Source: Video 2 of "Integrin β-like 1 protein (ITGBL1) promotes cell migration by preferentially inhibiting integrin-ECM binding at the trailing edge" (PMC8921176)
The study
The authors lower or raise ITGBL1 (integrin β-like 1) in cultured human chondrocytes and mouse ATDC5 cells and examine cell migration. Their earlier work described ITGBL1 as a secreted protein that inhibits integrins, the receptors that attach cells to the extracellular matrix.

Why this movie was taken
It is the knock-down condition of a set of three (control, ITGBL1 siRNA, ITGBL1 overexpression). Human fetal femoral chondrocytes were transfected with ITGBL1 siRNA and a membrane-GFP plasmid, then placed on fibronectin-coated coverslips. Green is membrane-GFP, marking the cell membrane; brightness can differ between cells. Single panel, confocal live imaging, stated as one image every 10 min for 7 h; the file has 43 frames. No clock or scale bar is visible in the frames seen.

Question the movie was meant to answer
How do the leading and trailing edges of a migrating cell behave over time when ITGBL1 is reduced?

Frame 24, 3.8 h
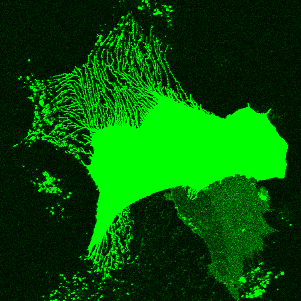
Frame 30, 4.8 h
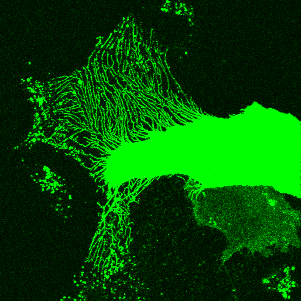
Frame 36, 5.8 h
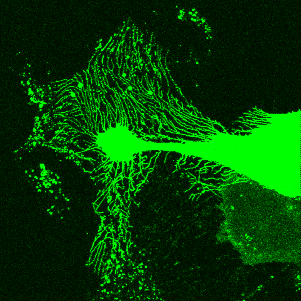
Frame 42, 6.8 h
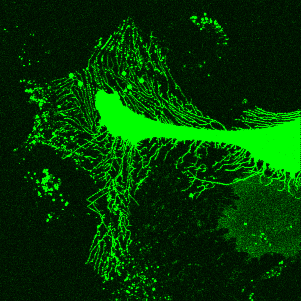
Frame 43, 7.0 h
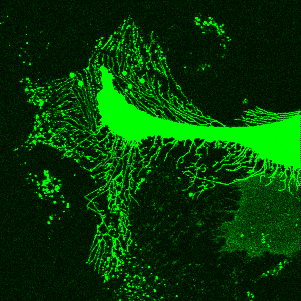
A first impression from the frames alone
Swellings multiply on old fibres and some move outward as the rear regrows. Seen: few round swellings are evident until about 4.8 h, several appear later, and two at the flank-apex border shift outward after about 6 h, when the rear lobe is spreading toward them. Established: migrasomes form on retraction fibres and depend on integrins in other cells. Inference: outward movement fits membrane or fluid pushed along fibres by the reversing rear, tension loss causing beading, or active transport. The joint timing with reversal is the unusual part.

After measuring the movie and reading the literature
Fixed blobs on old cell trails occasionally hop
On the fibres left behind by one moving cell, five round membrane blobs were followed: three stayed where they were and two each made one quick shift of about 5–8 micrometres and then stopped, with no sign that the returning rear of the cell pushed them steadily outward.

What could not be tested comes first. The swellings carry no migrasome label, ten-minute frames hide how they move, and no comparable cell with a reversing rear is available. So cause, identity and any link to ITGBL1 stay open. A test for a broken fibre at the moments of movement found none.

The first reader saw round swellings multiply on old fibres of an ITGBL1-depleted chondrocyte, two of them moving outward as the rear regrew. The swellings and both movements are real. A push from the rear is not supported.

After correcting frame jitter on fixed fibre tips, five lasting bodies can be followed, each about 2 µm across by the scale of Fig. 2a. Three of the five begin before the rear is smallest at 5.2 h, one begins as it starts to regrow, and one cannot be dated. Against a clean separation, two of them gain much of their brightness during early regrowth.

Three of five never move. The other two rest, shift once and rest again: C by 11.7 then 5.0 pixels between frames 36 and 38, B by 7.6 then 10.1 pixels between frames 39 and 41. Both shifts do follow the start of regrowth, and B's follows the rear's largest approach. Yet just before each shift D lay nearer the rear than the body that moved, and A was as near as B (27 and 28 pixels); neither D nor A moved, even when the rear came within 10-18 pixels. Surrounding fibres kept their pattern. C starts nearly along local fibres and then goes sideways; B ends across them, outside the outermost fibre. Local release and recapture is my leading guess, with movement along or between fibres close behind. Two events cannot decide.

Neither other movie shows such bodies within its fibres, but with one cell each and dimmer fibres this is weak.

The source paper shows this very cell in Fig. 2b, where the swellings are visible at 5-7 h, and never mentions them. I looked at all four figures and the supplementary text. Size, growth and fixed sites resemble migrasomes, which on fibronectin form at integrin foci and stay largely still; small puncta are known to move along fibres. What remains new is small: two of five resting, already large swellings in one cell relocated once. Tetraspanin-4 and integrin α5 labels with frames every few seconds would settle what they are and how they move.

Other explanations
1. Rear pushing membrane or fluid outward (first reader): about 0.1. For: 2 of 2 shifts come after regrowth began and go outward or sideways; B shifts just after the rear's largest approach (A and B distances fall from 38 and 36 to 27 and 28 px between frames 38 and 39); D and E gain much of their brightness during early regrowth. Against: just before C shifts (frame 36) the body is 40 px from C and 37 px from D; just before B shifts (frame 39) it is 28 px from B, 27 from A, 19 from D and 29 from E; A, D and E stay put then and later, with the body as near as 10-18 px. Three of five begin before the turnaround. Each shift is one episode followed by rest while the rear advances.

2. Movement along a fibre, active or passive: about 0.3. For: small puncta move along retraction fibres in live NRK cells and swellings move on model tubes; the first step of C is nearly parallel to fibres; no break seen. Against: sideways final steps of C and B.

3. Fibre break or tension-loss beading: about 0.1. For: mean of the distal fibre field falls from 100 to 79. Against: no local pattern change at the shifts, isolated bodies and slow growth; dimming may be bleaching.

4. Debris landing on fibres: about 0.07. For: floating bright bodies occur in the overexpression movie and B ends outside the network. Against: gradual growth at fixed sites.

5. One body fading as another appears: about 0.05. Against: size kept, and B caught at an intermediate place at frame 40.

6. Drift or compression artefact for the shifts: below 0.03, since neighbours stay still.

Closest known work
Nearest: PMC5674152 (opened in part). Integrin puncta on retraction fibres grow into migrasomes on fibronectin, carry active β1 integrin and are largely stationary. Same: round bodies growing at fixed sites on fibronectin, 3 of 5 stationary here. Differs: labelled NRK and MGC803 cells; no late shift in the passages read.

PMC9950420 (opened in part): small puncta move along fibres and merge into swellings that grow; swellings move on model tubes. Same: growth and mobility. Differs: here 2 of 5 shift 5-8 µm once they are already large and still, partly across fibres.

PMC10397319 (opened in part): integrin α5, PI(4,5)P2 and Rab35 at branch points before growth; molecular study.
PMC11473597 (opened in part): review; about 2 µm, hours to form, detached migrasomes may adhere to matrix.
PMC7617726 (opened in part): review; turning cells make fewer migrasomes; no account of shifts on rear regrowth in the passages read.
PMC12365025 (abstract only): growth accompanied by fibre rupture.

Left as new: only the two late shifts of already large, resting bodies, and the unlabelled example in a chondrocyte.

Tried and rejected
A Laplacian-of-Gaussian detector returned nothing even for plainly visible spots, so that negative was discarded. An opening-based detector gave many false hits on dense fibres and was replaced by a disc-minus-ring detector. Whole-patch phase correlation was replaced by tip registration. Distances for frames 32-39 in a check used the wrong object; a check replaces them. An unmasked ring correlation fell at the shifts (0.47 at B, 0.64 at C), but the moving swelling itself lay in or at the edge of the ring; with swellings masked the fall went away, so a fibre break was dropped. My earlier statement that all five swellings began before or at the turnaround was narrowed to 3 of 5 before, 1 at its start and 1 undatable. Earlier statement that A was closer to the rear than B was corrected to about equal (27 and 28 px). Searches for migrasomes in chondrocytes or with ITGBL1 found no direct report.

